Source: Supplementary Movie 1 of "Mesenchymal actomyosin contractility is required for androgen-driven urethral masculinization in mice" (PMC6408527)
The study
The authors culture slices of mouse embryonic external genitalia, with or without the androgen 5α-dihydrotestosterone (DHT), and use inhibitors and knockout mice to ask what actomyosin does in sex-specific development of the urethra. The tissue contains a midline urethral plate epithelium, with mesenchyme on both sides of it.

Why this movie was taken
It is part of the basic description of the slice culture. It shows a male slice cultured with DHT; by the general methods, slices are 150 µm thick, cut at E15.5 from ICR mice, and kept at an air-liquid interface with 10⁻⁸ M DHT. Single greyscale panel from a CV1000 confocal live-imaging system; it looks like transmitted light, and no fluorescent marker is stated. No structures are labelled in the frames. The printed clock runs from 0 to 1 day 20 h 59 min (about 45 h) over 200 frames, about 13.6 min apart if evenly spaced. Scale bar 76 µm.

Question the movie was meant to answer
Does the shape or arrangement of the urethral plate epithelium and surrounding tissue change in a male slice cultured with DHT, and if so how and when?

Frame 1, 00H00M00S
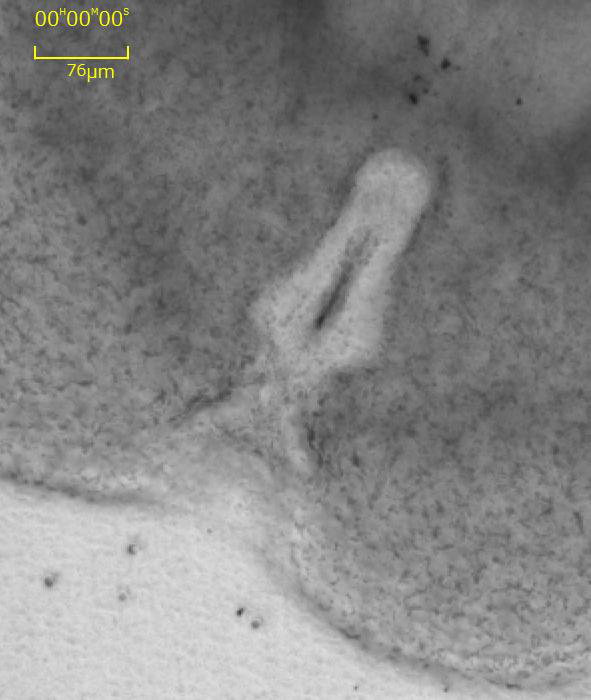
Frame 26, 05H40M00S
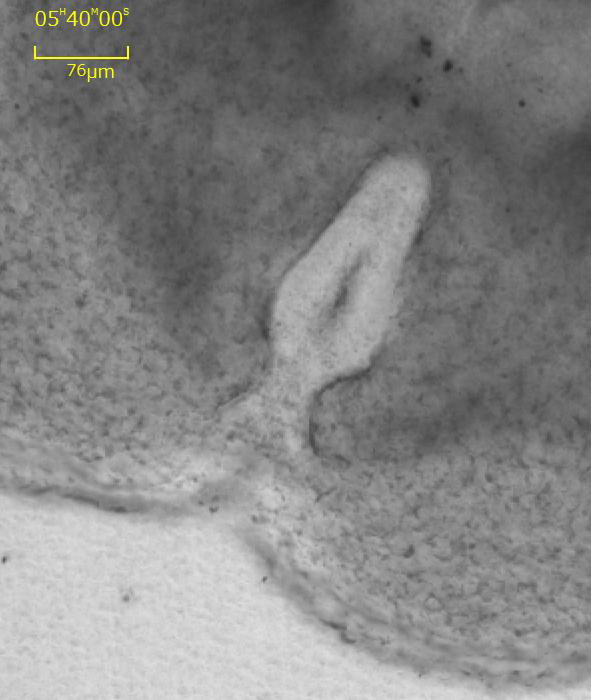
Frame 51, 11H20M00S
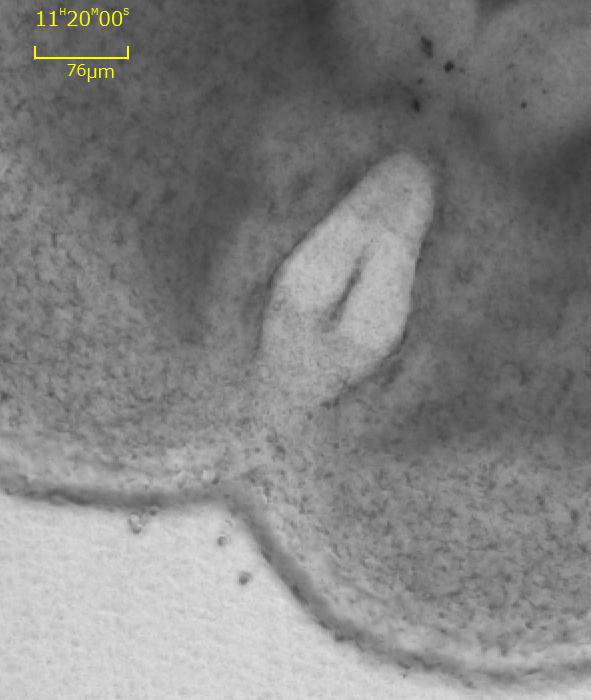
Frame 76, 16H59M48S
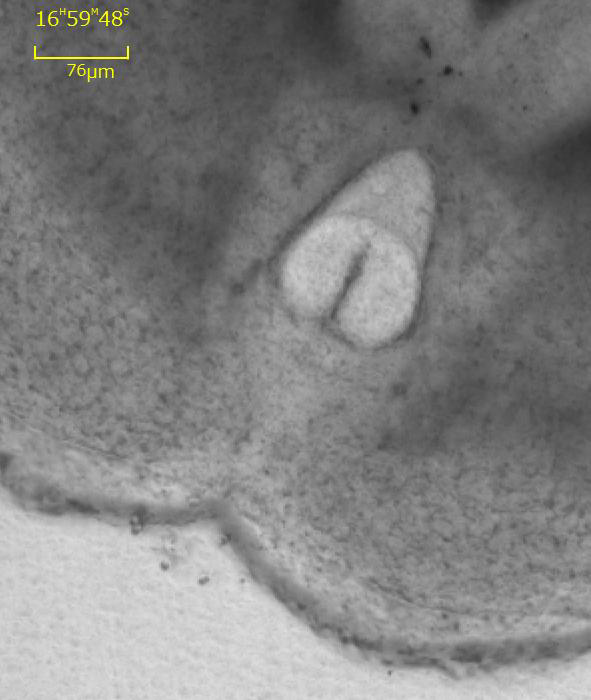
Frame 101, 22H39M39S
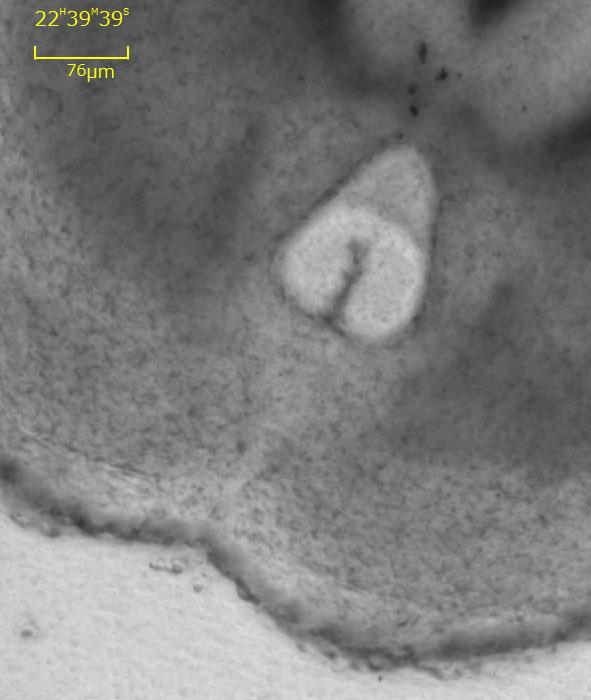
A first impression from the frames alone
Surface epithelium seals across an open midline gap just as the plate's neck stops narrowing and re-widens. Seen: at 0 h the dark epithelial margin is missing across the notch. The margin on the shoulder side extends medially, by roughly 60-80 µm by eye in 7-8 h. At about 5-6 h it appears to curve inward toward the bridge, and by about 8-10 h it joins the opposite margin in one continuous band. This edge moves faster than the flanking mesenchyme (about 3.5-4 µm/h in the notes). The neck is narrowest early and re-widens over about 5.7-9 h, overlapping the sealing. Inference: fusion or healing of the ectoderm may detach the bridge from the surface and release tension on it, so skin closure could come before plate separation instead of following mesenchymal infilling. Alternatives: healing of a cut edge, or the margin settling into focus.

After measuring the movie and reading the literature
Slice edge seals while its stalk already widens
In one cultured slice of embryonic mouse genitalia, the dark outline of the surface fills in across a pale midline notch within about seven to nine hours, but the stalk joining the urethral plate to the surface begins to widen before that closure is complete, so the finished seal cannot be what starts the widening.

The tests that would settle the cause cannot be run here: there is no depth stack, no epithelial marker, no ablation, and no second movie of the first ten hours. Everything below is one slice.

The urethral plate starts joined to the surface by a pale epithelial stalk. The first reader saw the dark surface margin missing across the notch, then closing, and proposed that skin closure releases the stalk.

The closing of the dark rim is real in the pixels. Margin lacking a dark rim falls from 128 µm at 0 h to 58 µm at 4.5 h and zero by 7.2 h, or about 9 h with stricter thresholds. It closes from both sides, and drift and splices do not explain it.

The notch is mostly not open at the start. Pale material fills it, with texture almost as weak as background, rising later. Thin, sloping or out-of-focus epithelium would look like this (inference). Small near-background patches leave room for a narrow gap. Sections in the paper show plate and surface epithelium continuous there.

The stalk does widen during closure, as the first reader said, but it starts before closure is complete. At its narrowest level it measures 37 µm at 1-2 h, 49 µm at 5.4 h, 61 µm at 7.2 h and 78 µm at 11.8 h. Across five levels and nine tracker settings, widening begins while 12-88 µm of rim is still missing in 44 of 45 runs. Completed sealing therefore cannot start the widening in this slice. Some results lean the other way: rim closure accelerates at about 3.6-5.4 h as widening starts, half of the widening falls near the moment of joining, and heavier smoothing delays onset to 6.1 h. Release by a partly advanced edge, or a common cause, stays possible.

A continuous rim is also not sufficient. In Movie 3 (one slice) the plate stays attached under a continuous rim from 19 to 37 h, although blebbistatin could block a later step. In the DMSO slices of Fig. 3 the rim darkens by 48 h and the plate persists (by eye).

The best reading is a slice edge rounding and healing over a thin notch. The source paper does not describe or plot it in the text read, and Fig. 6 shows only 48 h mesenchyme. A later study of similar slices credits converging mesenchyme. What is left as new is the timing in one slice. E-cadherin z-stacks from 0 h, with and without DHT, would settle it.

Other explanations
1. First reader: ectodermal sealing releases the stalk (about 8%). For: overlap in time; closure accelerates at 3.6-5.4 h as widening starts; half of the widening falls near the moment of joining, so release by PARTIAL advance of the edge is not excluded. Against: onset precedes completed closure in 44 of 45 tracker runs, one slice; no clear change at joining; continuous rim with attached plate in Movie 3 (but myosin II is inhibited) and in DMSO slices at 48 h. No ablation, so cause is untested.
2. Purely optical, margin entering focus (about 15%). For: notch texture near background at 0 h, rising later. Against: flanks and bridge are textured throughout; the outline changes from a diffuse slope to a sharp corner, closing from both sides.
3. Common cause: mesenchymal movement or slice contraction widens the stalk and sharpens the notch (about 17%). For: both speed up from about 4 h. Against: no strain or force measurement was made.

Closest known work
PMC11623300 (passages opened) is nearest apart from the source: 150-µm E15.5 slices imaged live; urethra connected to the skin at 0 h, Nr5a1+ mesenchyme converges and fills the ventral space by 48 h. Same preparation and outcome; no separate rim closure in the passages read. What is left as new is only the timing: rim gap closing by 7-9 h, and stalk widening starting before it ends, in one slice. PMC6408527 (source, opened): same movie, no such measurement. PMC11899664 (passages opened): mouse urethra forms without an obvious open groove, against a developmental open gap. PMC4846376 and PMC7008250 (abstracts only): surface ectoderm in neural fold fusion, an analogy for the first reader's idea. PMC13016479 (abstract only): models of embryonic epithelial healing.

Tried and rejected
First rim kymograph had contour jumps at debris; replaced, though a check itself is wrong at the notch at 16-25 h. Gradient-edge neck tracker was ambiguous mid-neck; checked with dark-border tracking and 45 settings, where mid-neck stayed unstable. Half-time of darkening along the arc was too noisy to separate a front from darkening in place. Six literature searches found no paper on surface sealing in genital slices; four were unused.

